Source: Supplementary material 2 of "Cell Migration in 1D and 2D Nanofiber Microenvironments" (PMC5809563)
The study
The authors seed human U251 glioblastoma cells on fibronectin-coated, suspended polystyrene nanofibers about 400 nm in diameter (STEP fibers), track cell centroids, and compare the tracks with a computer model of cell traction. Cells are sorted by local fiber geometry: one single fiber, two parallel fibers, or a net of orthogonal fibers.

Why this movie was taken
It is an example cell for one of the three geometries. From the file order it is probably the two-parallel-fiber case, but the caption does not say so, and a single fiber is possible. The cells stably express GFP-actin (green). This is a single-panel, widefield GFP view, cropped around a chosen cell; the fibers are not labelled in this channel. Images were taken with a 20x air objective every 15 min for 5 h; the printed clock runs from 00 to 300 (minutes). Scale bar 50 µm. No drug or genetic treatment is applied beyond the GFP-actin label.

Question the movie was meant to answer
How do the position and shape of a cell on this fiber geometry change over time?

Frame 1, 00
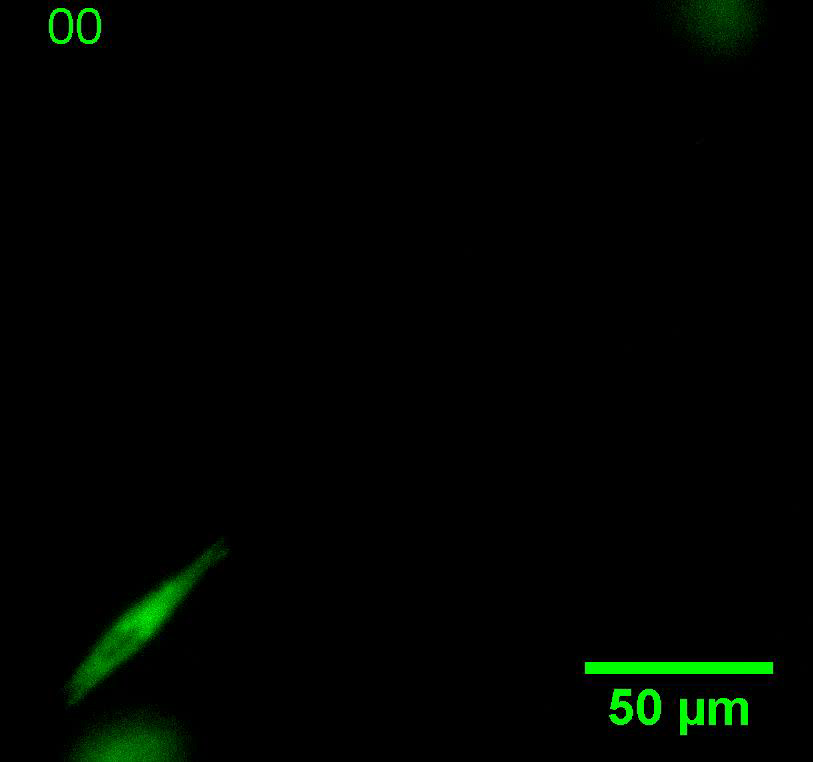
A U251 glioblastoma cell is hanging on suspended, fibronectin-coated nanofibers, where it can adhere only along the fibers and has drawn itself into a spindle about 60 µm long and roughly 12 µm across. In other cells spread on such fibers, focal adhesions cluster mainly at the cell poles (PMC9443471). Actin polymerization extends a protrusion along the fiber, and myosin II pulls the two ends against each other. Net movement needs one end to hold while the other lets go, so the movie asks how the cell's position and shape change when the geometry leaves essentially one axis of travel.

At the start the cell is already spread and stretched, not rounded. It is also asymmetric: a dim oval, probably the nucleus excluding GFP-actin, sits toward the broader end, and the actin signal is strongest just beside it, on the side of the long, thin extension. That extension may be a leading protrusion or a tail still to retract; one frame cannot tell. It ends in two faint tips about 2.5 µm apart, a first hint that two fibers carry the cell, though the fibers are invisible and one protrusion could split. The bright region could be filament-rich cortex or simply thicker cytoplasm, since GFP-actin labels both monomer and filaments. The blurred neighbours probably lie in another focal plane.

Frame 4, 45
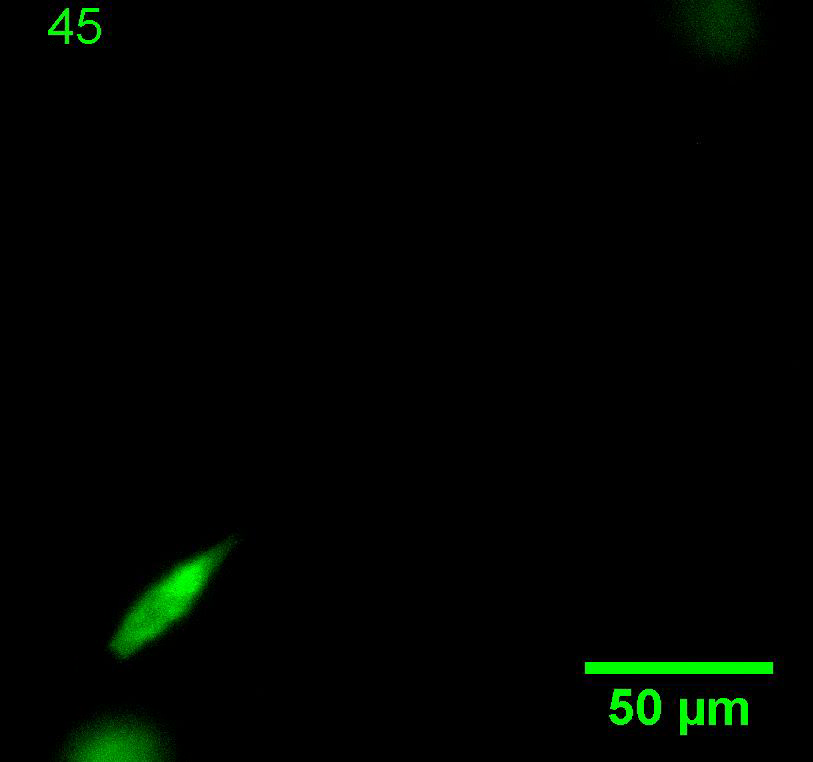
The cell is moving by letting go of its tail while its front holds, which answers the open question: the thin extension is the leading end, at least for now, and the broad end is the rear. The rear first narrows to a fine thread at 15 min, probably a retraction fibre on its last adhesions. By 30 min that thread is gone and the rear tip lies about 4 µm to one side of it, so the cell may hold two separate lines and release one before the other. The rear then comes in fastest between 30 and 45 min, by roughly 11 µm. Over the whole interval the rear advances about 17 µm and the front only about 3 µm, so the cell shortens from about 60 to 46 µm and its middle shifts about 10 µm toward the extension.

Myosin II contraction probably pulls against the held front until the weaker rear adhesions fail, though neither is labelled here. The body becomes broader and blunt at the back. GFP-actin stays strongest just behind the leading extension, but it brightens over the nuclear region at least as much, so the same cytoplasm packed into a shorter, thicker cell explains the change better than a contracted patch of cortex.

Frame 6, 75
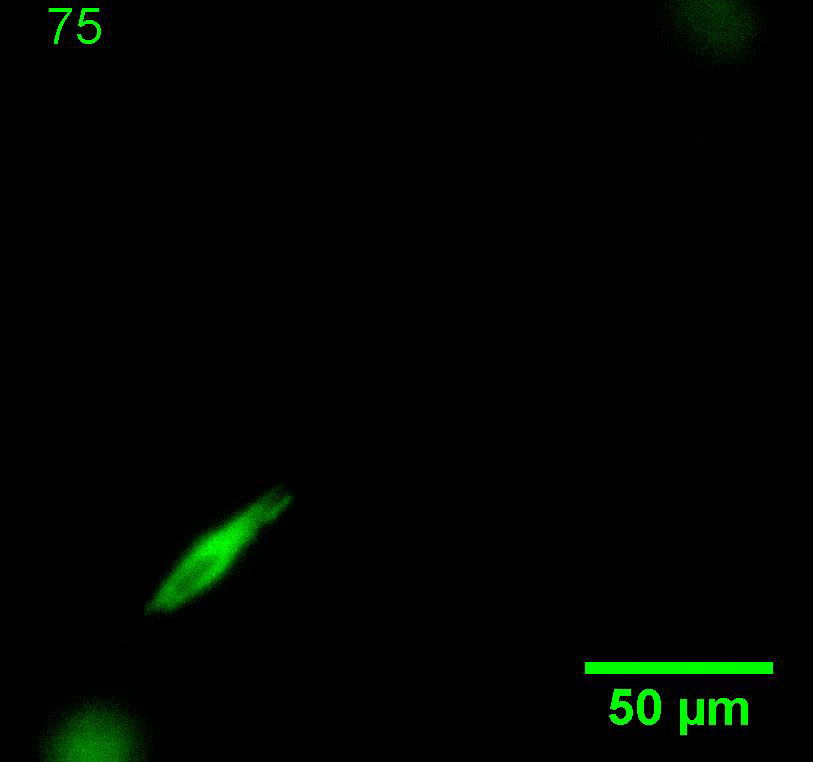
The cell has switched from pulling in its tail to crawling with both ends, and its front is now protruding in earnest. The front advances about 9 µm in each 15 min step, probably as actin polymerizes along the fiber and new adhesions form. The rear follows by about 12 µm, then only about 3 µm, so the cell shortens slightly before stretching to about 49 µm. Its middle moves roughly 16 µm in 30 min, clearly faster than before. Releasing the old rear adhesions may have removed the drag, though adhesions are not labelled.

The front also forks into two strands a few micrometres apart, with the brighter GFP-actin shifting from one strand to the other. This favours two closely spaced parallel fibers, each guiding a protrusion, although a split protrusion on one fiber remains possible. The dim oval is now sharply outlined behind the actin-rich region, strengthening its identification as the nucleus, and the blunt rear tapers again as the cell lengthens.

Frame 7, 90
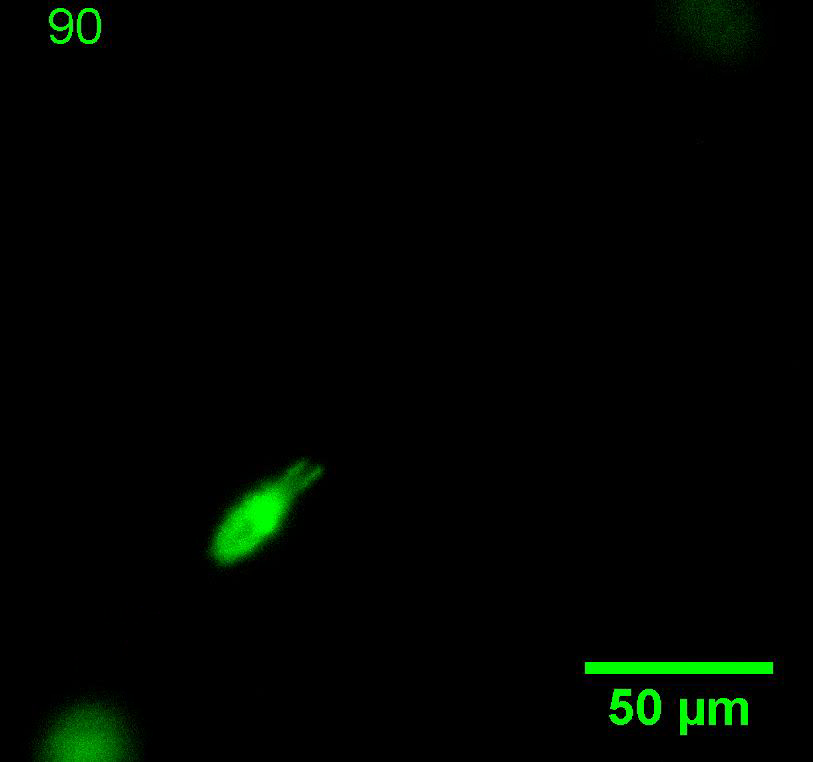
The cell releases its rear in one large step while its front keeps protruding, so this is its fastest stretch so far. The rear comes forward about 22 µm in 15 min and the front about 11 µm, which shortens the cell from about 50 to 39 µm and carries its middle about 16 µm, roughly twice the recent speed. Stretching before 75 min probably loaded the tapered rear until myosin-driven tension broke its adhesions; the tail is now gone and the back is rounded.

The two front strands have advanced while staying parallel and about 4 µm apart, on the same two lines as 15 min earlier, as expected if each follows its own fiber; this strengthens the two-fiber reading. The body thickens and GFP-actin brightens ahead of the nucleus, where gathered cytoplasm or contracted cortex would look alike. The nucleus itself looks shorter and rounder, perhaps because axial tension has relaxed, though the thicker cytoplasm around it also blurs its outline.

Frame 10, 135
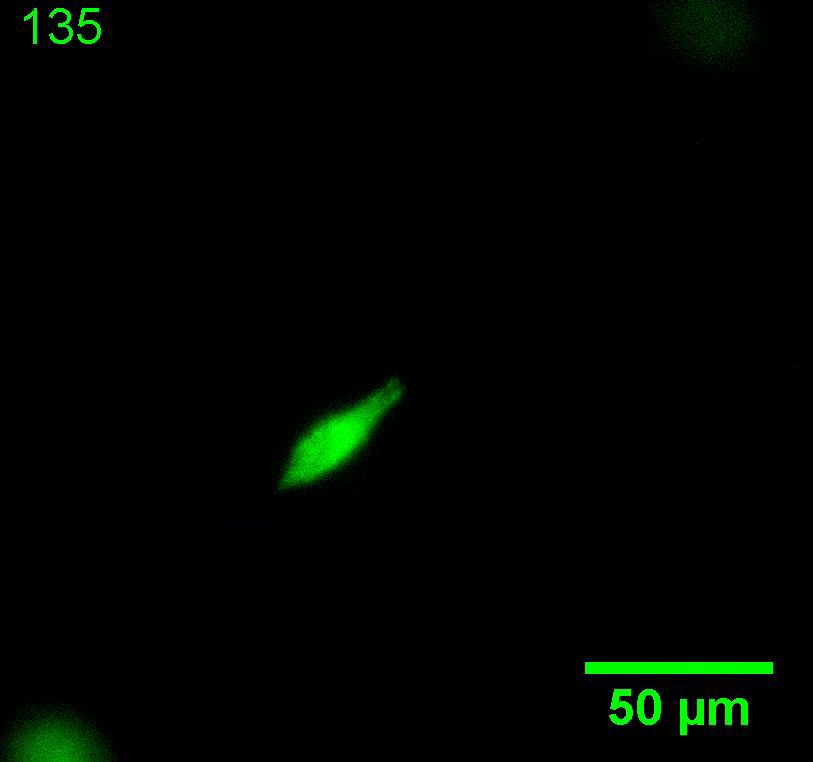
The cell completes another stretch-and-recoil cycle, but this one starts with its rear going backward. In the first 15 min the rounded back re-extends about 11 µm while the front advances about 12 µm, so the cell lengthens from about 38 to 61 µm and its middle hardly moves. The rear then comes in by about 13 µm and 23 µm, the front keeps advancing, and by 135 the cell is about 42 µm long with its middle some 27 µm farther along.

The rear extension corrects my reading that the tail was finished: the cell either protruded backward or respread along a residual thread too faint to see. Renewed rear grip probably stalled travel until contraction broke it. GFP-actin dims with stretching and brightens with shortening, favouring packed cytoplasm over new filaments, yet its peak stays ahead of the nucleus, so polarity persists. The front is again double-stranded, which still fits two fibers.

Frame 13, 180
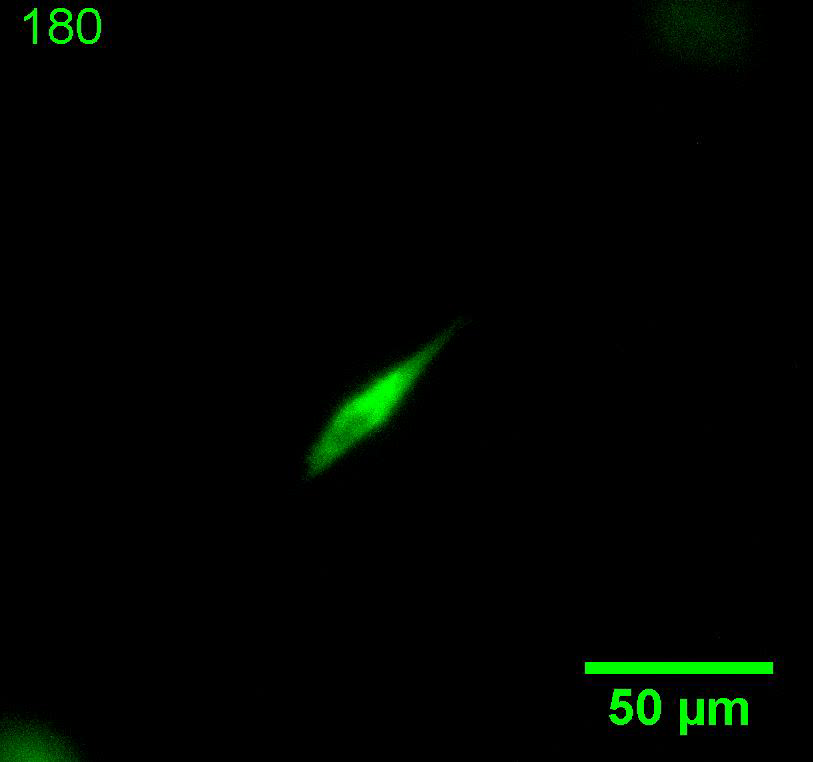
The cell is now stretching from the front while its rear largely holds. The leading extension advances about 11, 7 and then 6 µm per 15 min step, but the rear gains only about 7 µm overall and stalls between 150 and 165. The cell therefore lengthens from about 43 to 60 µm, mostly before 165, and its middle moves only about 16 µm, slower than in the last interval. Actin polymerization probably drives the front while persistent rear grip stores tension.

The front changes from a blunt, double-edged end to one fine tip on one of the two earlier lines, so one strand has retracted or become too thin to see. The rear tip meanwhile sits about 3 µm to the side at 150, near the first line at 165, and to the side again at 180. Ends that swap between the same two lines still fit two fibers, gripped one at a time.

The nucleus is again a dim, elongated oval. GFP-actin ahead of it brightens slightly from 165 to 180 although length barely changes, so overall shortening is not the only cause, as I had favoured. Cytoplasm moving forward or local actin assembly could contribute, as could a focus shift.

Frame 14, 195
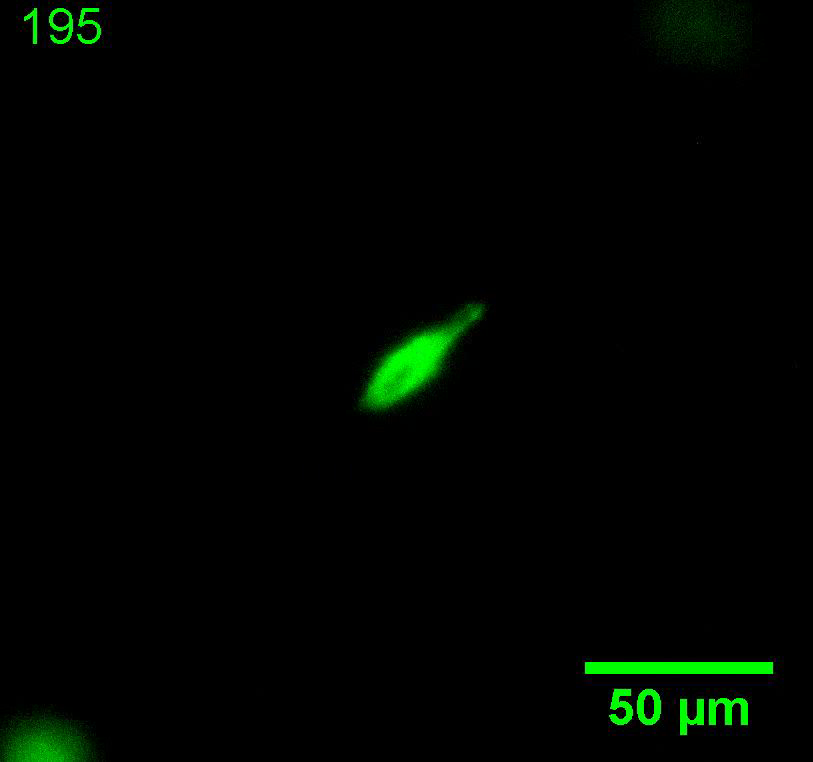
The cell releases the grip that had held its rear through the previous stretch and recoils toward its front. The rear advances about 23 µm in 15 min, while the front keeps its hold and gains about 6 µm, so the cell shortens from about 60 to 43 µm and its middle moves roughly 14 µm. Tension stored during stretching, probably with myosin II contraction, likely broke the rear adhesions. This repeats the earlier load-and-release steps.

The nucleus moves forward about 18 µm, and most of the shortening lies between it and the front, so the cell draws its body toward the anchored extension rather than just collapsing a tail.

GFP-actin now brightens around and behind the nucleus too, as packed cytoplasm predicts. The fine tip has become blunt, about 5 µm wide, with a small bright spot that may be local actin assembly at a renewed protrusion. Its width could span two fibers again, but no separate strands are resolved.

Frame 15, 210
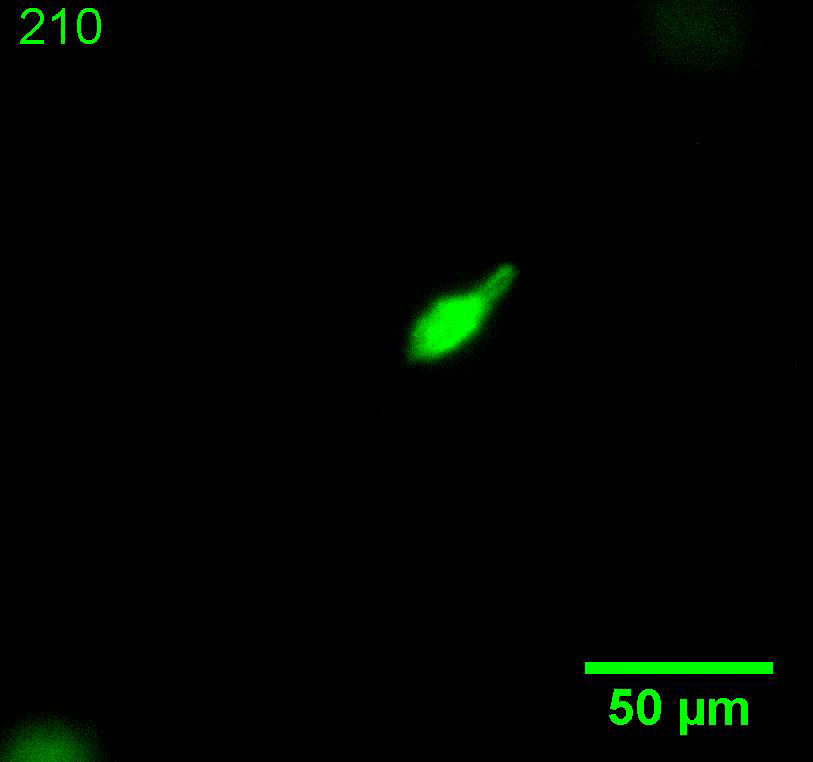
The cell keeps travelling at close to its fastest pace without pausing to stretch, because its rear is still letting go while its front has resumed protruding. The rear advances about 18 µm and the front about 13 µm, twice its previous step, so the middle moves roughly 15 µm and the cell shortens from about 44 to 39 µm. The earlier release probably left little rear grip, letting contraction and front growth work together, though adhesion and myosin are not labelled.

The body becomes shorter and broader, much as it did at 90, and GFP-actin fills it so brightly that the nucleus can no longer be outlined. Thicker cytoplasm above and below it, or display saturation, would explain this without any loss of the nucleus.

The front extension carries GFP-actin mainly along one edge, with only a weak shoulder about 2 to 3 µm to the other side. This could be a protrusion running on one fiber with a thin sheet reaching a second, or the cortex of one broad protrusion; it does not settle the fiber number.

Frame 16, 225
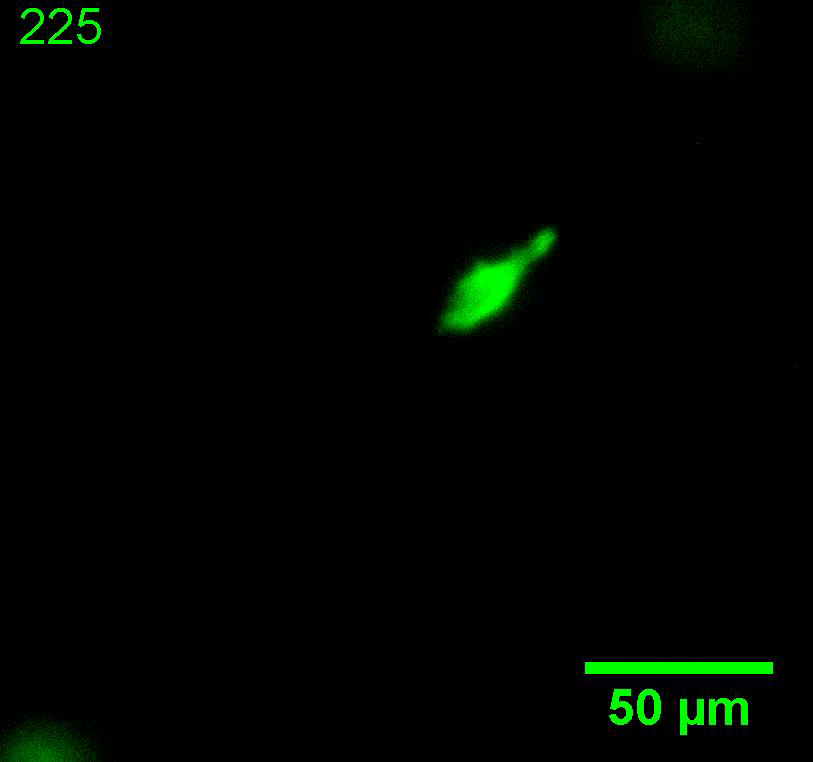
The cell now glides with both ends moving almost together: the front advances about 14 µm and the rear about 11 µm, so its middle moves roughly 13 µm while it lengthens only slightly, from about 39 to 42 µm. Front protrusion and rear release are therefore nearly balanced, with little sign of the long stretches that earlier preceded recoil. The rear does taper a little more, so some adhesion there may be starting to resist, though adhesions are not labelled.

The leading extension becomes a small GFP-actin-bright knob on a narrower neck. Local actin assembly at the tip, probably on freshly gripped fiber, would explain this, but so would a pocket of thicker cytoplasm. Only one strand is resolved at the front, so the fiber number stays open.

The body slims and a slightly dimmer area returns toward its rear, probably the nucleus, supporting thicker cytoplasm or saturation as what hid it. GFP-actin remains strongest ahead of it and along one flank.

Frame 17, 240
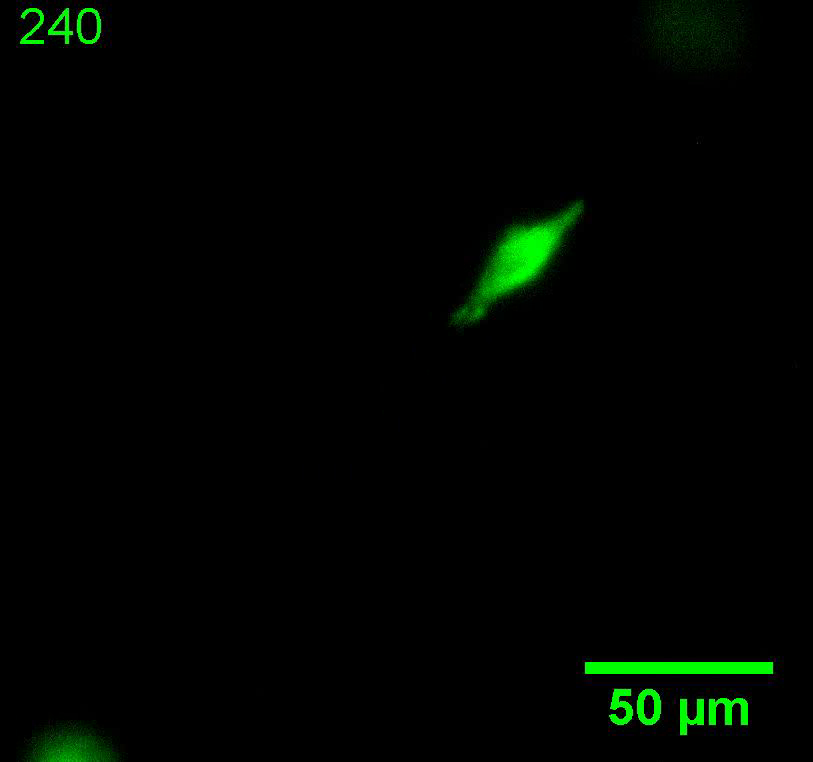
The cell's rear is gripping again while its body keeps moving, so the brief balanced glide gives way to another stretch. The front advances about 10 µm but the rear only about 3 µm, lengthening the cell from about 41 to 48 µm. The GFP-actin-rich body nevertheless moves about 14 µm, more than either end, and draws out a thin, dim tail behind it. The slight rear taper at 225 was therefore probably the start of this resistance. Myosin II tension probably pulls the cytoplasm and nucleus toward the front while residual adhesions hold the tail, though neither is labelled.

The tail ends in a small, uneven, possibly forked patch a few micrometres wide. It could mark anchorage on two fibers, or retraction fibres and membrane left on one.

The front knob has smoothed into a dimmer, tapering tip, so its GFP-actin enrichment was temporary, whether locally assembled actin or a cytoplasmic pocket.

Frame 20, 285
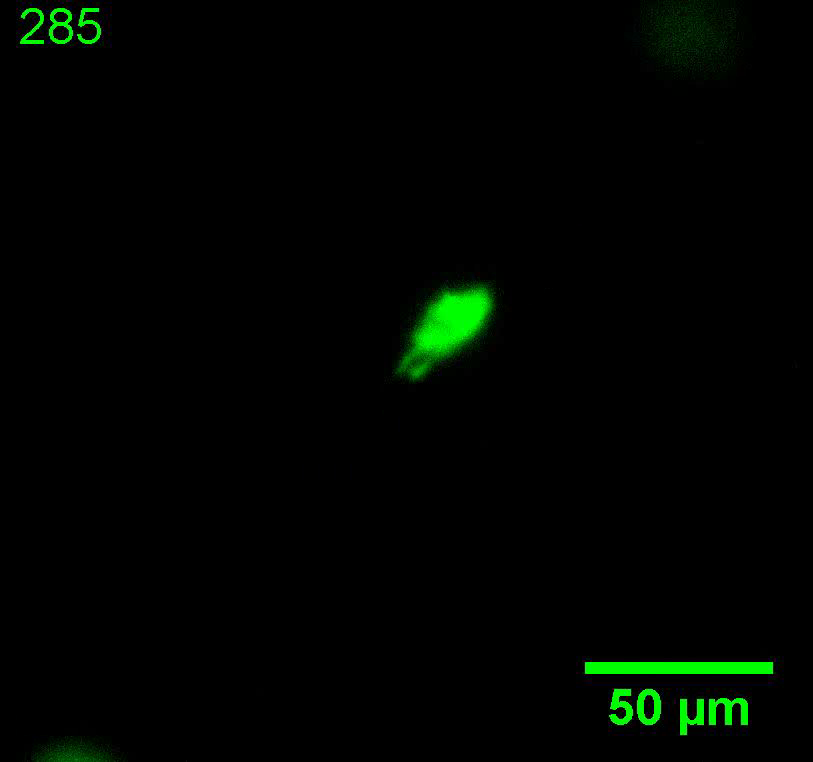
The cell reverses direction: its old front lets go and its former tail becomes the leading end. It first stretches both ways, from about 48 to 66 µm, as faint threads extend about 8 to 10 µm from each end and its middle stays put. The old front then comes in about 12 µm and, by 285, about 27 µm more, while the former rear gains about 13 µm in the last step. The cell recoils to about 37 µm, its middle roughly 26 µm back along the same axis. The rear grip probably won the contest under myosin tension.

At 255 a second GFP-actin patch appears on the old rear side of the nucleus, perhaps preparing the switch, but the strongest signal stays on the old front side and now trails. Actin enrichment therefore does not reliably mark the front.

The new front splits into two strands 3 to 4 µm apart, close to the two lines the ends have used before, which strengthens the two-fiber reading. The forked patch left at the tail at 240 was probably a firm anchor or nascent protrusion.

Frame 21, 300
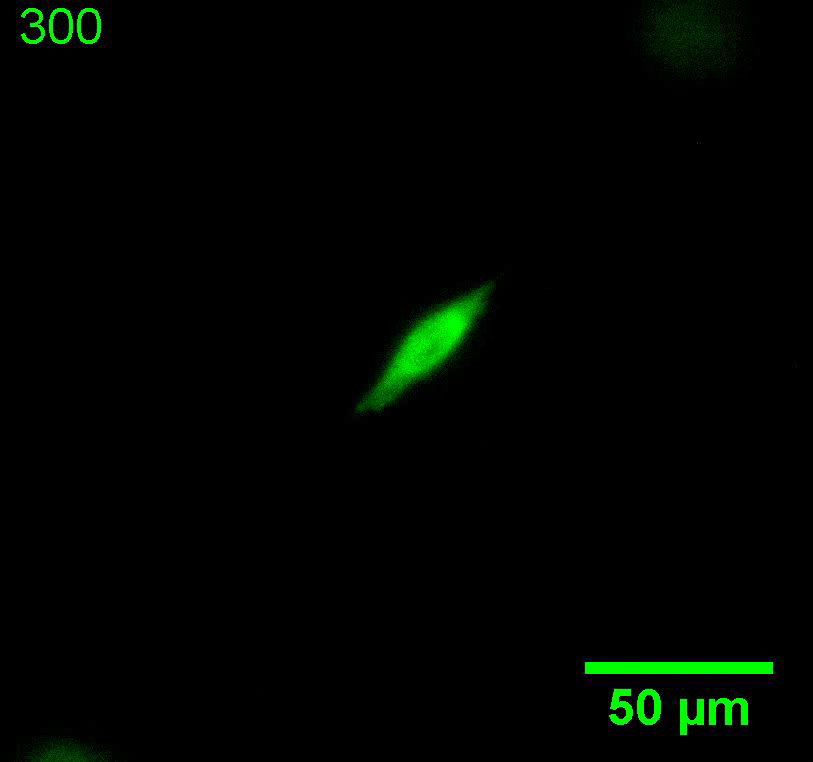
The cell keeps its reversed polarity and begins a new stretch, now in the opposite direction. The new front advances about 14 µm in 15 min while the trailing end stays put or slips about 1 µm backward, so the cell lengthens from about 37 to 51 µm and its middle moves only about 6 µm. Actin polymerization probably drives the front, while renewed grip at the old front, whose blunt edge is now drawn to a point, holds the rear.

GFP-actin dims across the slimmer body and the nucleus reappears as a dim oval, as expected when packed cytoplasm spreads out. The brightest patch still trails the nucleus, so this protrusion does not need an actin-rich region behind it. One tip leads along one of the two earlier lines, and a dimmer shoulder about 3 µm to the side follows a few micrometres behind. This is compatible with two fibers gripped unequally, though the strands are not cleanly separated here and the fibers remain unseen.

Summing the intervals, the cell ends roughly 105 µm along its original direction, having travelled by repeated stretch and release. One frame cannot show whether the reversal will last.

